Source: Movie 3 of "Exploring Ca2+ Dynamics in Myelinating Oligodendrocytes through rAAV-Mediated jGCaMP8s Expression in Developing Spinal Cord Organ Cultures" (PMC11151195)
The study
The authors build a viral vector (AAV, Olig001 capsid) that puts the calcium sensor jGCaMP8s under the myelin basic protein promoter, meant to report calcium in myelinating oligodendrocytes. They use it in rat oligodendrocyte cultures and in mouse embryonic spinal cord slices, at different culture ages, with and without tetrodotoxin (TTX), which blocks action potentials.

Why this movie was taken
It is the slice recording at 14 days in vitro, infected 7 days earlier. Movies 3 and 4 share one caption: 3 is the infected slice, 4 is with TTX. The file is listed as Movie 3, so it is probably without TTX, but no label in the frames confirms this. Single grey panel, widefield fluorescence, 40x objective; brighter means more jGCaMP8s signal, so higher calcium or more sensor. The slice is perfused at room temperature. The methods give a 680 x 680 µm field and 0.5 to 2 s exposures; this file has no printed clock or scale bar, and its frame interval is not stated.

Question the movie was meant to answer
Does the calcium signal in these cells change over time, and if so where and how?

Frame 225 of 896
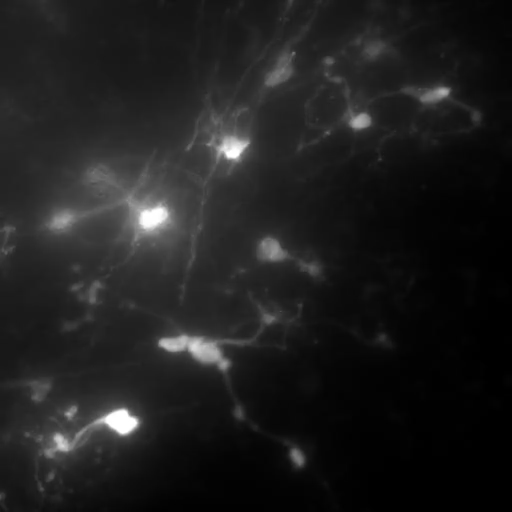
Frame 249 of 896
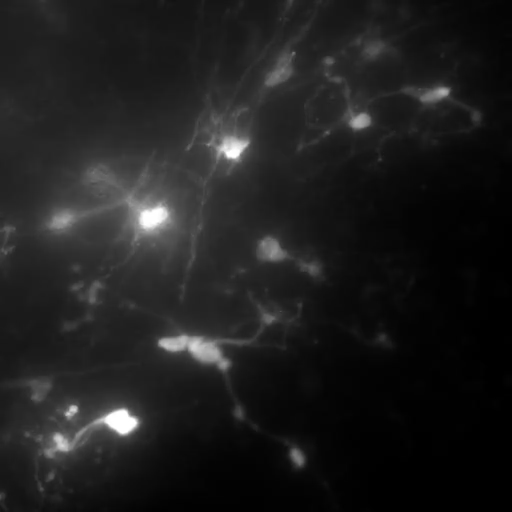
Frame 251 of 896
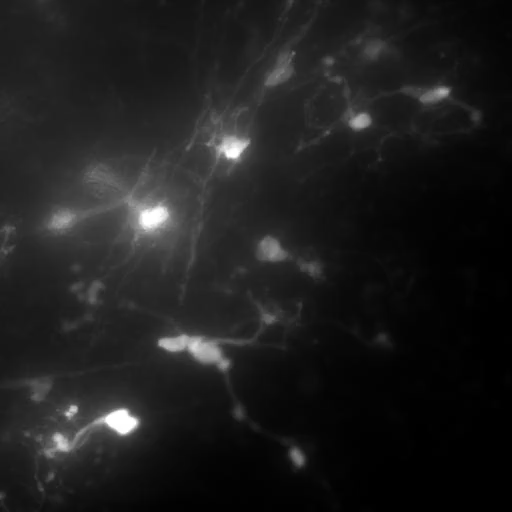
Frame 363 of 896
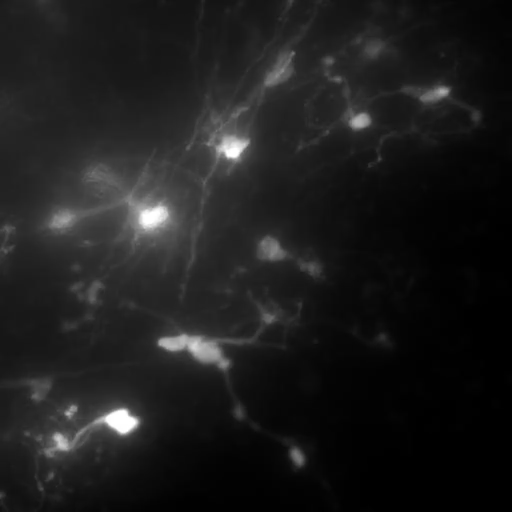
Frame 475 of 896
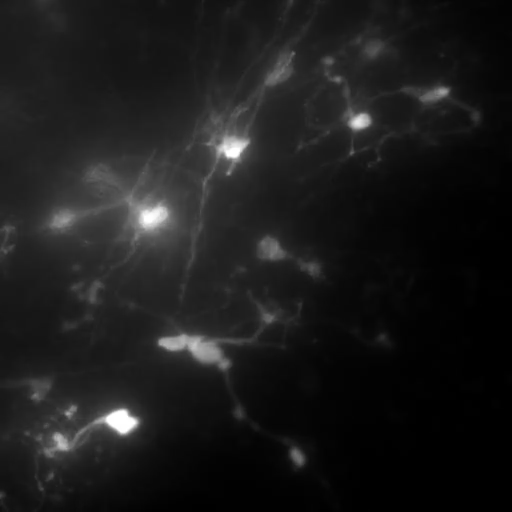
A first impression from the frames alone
Parts of one cell respond in sequence, fine processes before the soma. Frames: a process spot lights at about 199-215, and a fine terminal branch strengthens gradually toward 363 with no somatic change. A short process lights at about 381-395, then the soma climbs from about 385, peaks near 535 at over 40% and loses more than half of the rise by 641. Inference: process events may accumulate until the cell body responds. The order could also be chance, because independent domains are active throughout the field, and the parentage of the fine branches is unproven.

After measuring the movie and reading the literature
Short process lights just before its cell body
In one oligodendrocyte, a short process beside the cell body brightened about half a minute before the cell body began a five-minute calcium rise, but over all 25 cell-body rises counted in four movies, process flashes were as common after the rise began as before it.

What the claim needs and lacks comes first. A causal or summing claim needs perturbation, 3D tracing and an excess of process events before, but not after, somatic rises. The first two cannot be run here. The third came out against a general rule: over 25 rises of 14 bright bodies in four movies, nearby process events in the 15-kept-frame window numbered 19 before and 23 after, with 13.4 expected (p = 0.11). Windows of 8 and 30 kept frames reach p = 0.044 and 0.021, but again with more events after than before. Activity clusters around rises without a preferred order. Movie 3 alone does favour 'before' (9 against 3, p = 0.001), but 5 of the 9 come from the cell that prompted the test, and movies 4, 5 and 7 show no excess.

The sequence itself is in the pixels, for one cell and one event. A spot on a process of the round upper-right oligodendrocyte brightens at about frame 199; a fine curled branch steps up at about 249 and 295; a short process lights from about 375; the soma then climbs 44% to frame 533 and loses 61% of that rise by 641. Constant soma width, sub-pixel drift and a falling neighbour rule against focus and display.

The last link is the stronger. Half-rise times run along the short process from bulb (387-395) to shaft (397), neck (397-405) and soma (445-449). At about 2 s per frame, inferred from Fig. 3h'', the bulb leads the soma by about half a minute. That the bulb triggers the soma is untested, and some measurements speak against it: the hillock on the far side starts at 375, the spot and a bouton within ten frames, and the bulb goes dark near 490 while the soma still rises. A shared drive reaching thin processes first fits as well.

The earlier links are weak. The spot and branch come five or more minutes before the somatic onset, the spot fires repeatedly, and the branch seems to run toward the neighbour's arbour. 'No somatic change' before 363 is soft, because the soma stayed level while neighbours dimmed 13-17%. In movie 4, the same field listed as TTX, this cell only dims; one cell cannot show dependence on action potentials.

The paper plots process events and pooled averages; its Fig. 3 insets show other processes, and Extended Data 3-1, 3-3 and 3-4 contain no process-to-soma order. Process-first, soma-later calcium with a threshold is known in astrocytes, and a high summation threshold has been proposed in precursors. What remains is a single example in a maturing oligodendrocyte.

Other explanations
1. Chance order among independent domains. For: 23 nearby events in the movie; 34% chance of at least one by rate alone in 15 frames (inference). Against: with the onset corrected to frame 397 the index rise has 3 events before against 0.79 expected, p = 0.027; but this is the rise that prompted the test, and moving the window gives p = 0.35 (8 kept frames) and 0.17 (30). About 35% for bulb and soma; about 80% for the earlier events.
2. Shared drive, or clustering of activity around a rise, with thin processes responding first. For: hillock, spot, bulb and bouton start within about 10 frames; pooled events are raised both before and after rises (15 frames: 19 before, 23 after, 13.4 expected; 30 frames: 39, 42, 26.6). Against: no field-wide burst at 375-400, 6 events in 25 frames. About 40%, overlapping (a).
3. Focus or drift: under 5%.
4. Encoder artefact: blurs timing, cannot make +44% over 150 frames; refresh-like jumps sit at 251, 501, 751 and not 375-400. Under 5% for the events.
5. Soma glare onto processes: under 5%, the process rises first and the ring rises on its side only.

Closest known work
Nearest in biology: PMC11649242 (opened, passages): in cortical astrocytes arbour rises precede the soma (11.1 against 13.2 s after stimulus onset) and the soma responds once about 23% of domains are active (995 astrocytes in that analysis). Same direction; differs in cell type, evoked stimulus, and seconds rather than minutes.
PMC11089000 (opened, passages): hippocampal astrocytes, centripetal spread to the soma, some events fail to reach it. Same direction; differs in cell type and time scale.
Nearest in lineage: PMC10709653 (opened, passages): OPC signals are mostly process microdomains, somatic transients are rare, a high summation threshold is inferred; mature oligodendrocyte signals are mostly in processes and myelin. No process-to-soma order in the passages read.
PMC10767123 (opened, passages): cultured oligodendrocytes, soma events rarer than process events.
PMC5052029 (abstract only): NG2 cells integrate synaptic input in dendritic and global signals.
Battefeld 2019, Baraban 2018 and Krasnow 2018 are cited in the source; not opened. What is left as new: one maturing oligodendrocyte in a slice showing process-before-soma order over tens of seconds, n = 1 event.

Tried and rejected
- First pooled test (17 before, 22 after, 13.4 expected, p = 0.21) caught the index rise too early (frame 313). Repeated with frame 397 and three windows, all reported: before / after / expected, p. 8 kept frames: 13 / 16 / 7.1, p = 0.044. 15: 19 / 23 / 13.4, p = 0.11. 30: 39 / 42 / 26.6, p = 0.021. Leaving out the index cell: 10 / 14 / 6.3, p = 0.13; 14 / 21 / 11.8, p = 0.31; 32 / 39 / 23.6, p = 0.081. Rises with at least one event, all: 10 of 25 (5.2 expected, p = 0.012), 11 of 25 (8.3, p = 0.12), 16 of 25 (11.9, p = 0.014). Leaving out the index cell: 8 of 23 (4.5, p = 0.043), 9 of 23 (7.2, p = 0.23), 14 of 23 (10.3, p = 0.023). So events cluster around rises, but not before more than after.
- Movie 3 alone: 6 / 3 / 1.4 (p = 0.002), 9 / 3 / 2.6 (p = 0.001), 14 / 6 / 5.1 (p < 0.001). This favours precedence in this one movie. Kept weak because the index cell gives 5 of the 9, one contributing soma is 48% saturated, three of six onsets fall at 685-757 when the field is busiest and circular shifts ignore that trend, and p values are unadjusted for windows.
- A repeat at the index cell's second, smaller rise: process steps at about 745, soma at 751, an encoder refresh, so order unreadable.
- Focus, drift, saturation, glare, encoder.
- Low power: crude onsets, some bright bodies may not be somata, movie 5 yields 10 events. The detector does recover the visible bulb, spot and fine-branch events. Movies 1, 2, 6, 8, 9 not opened.

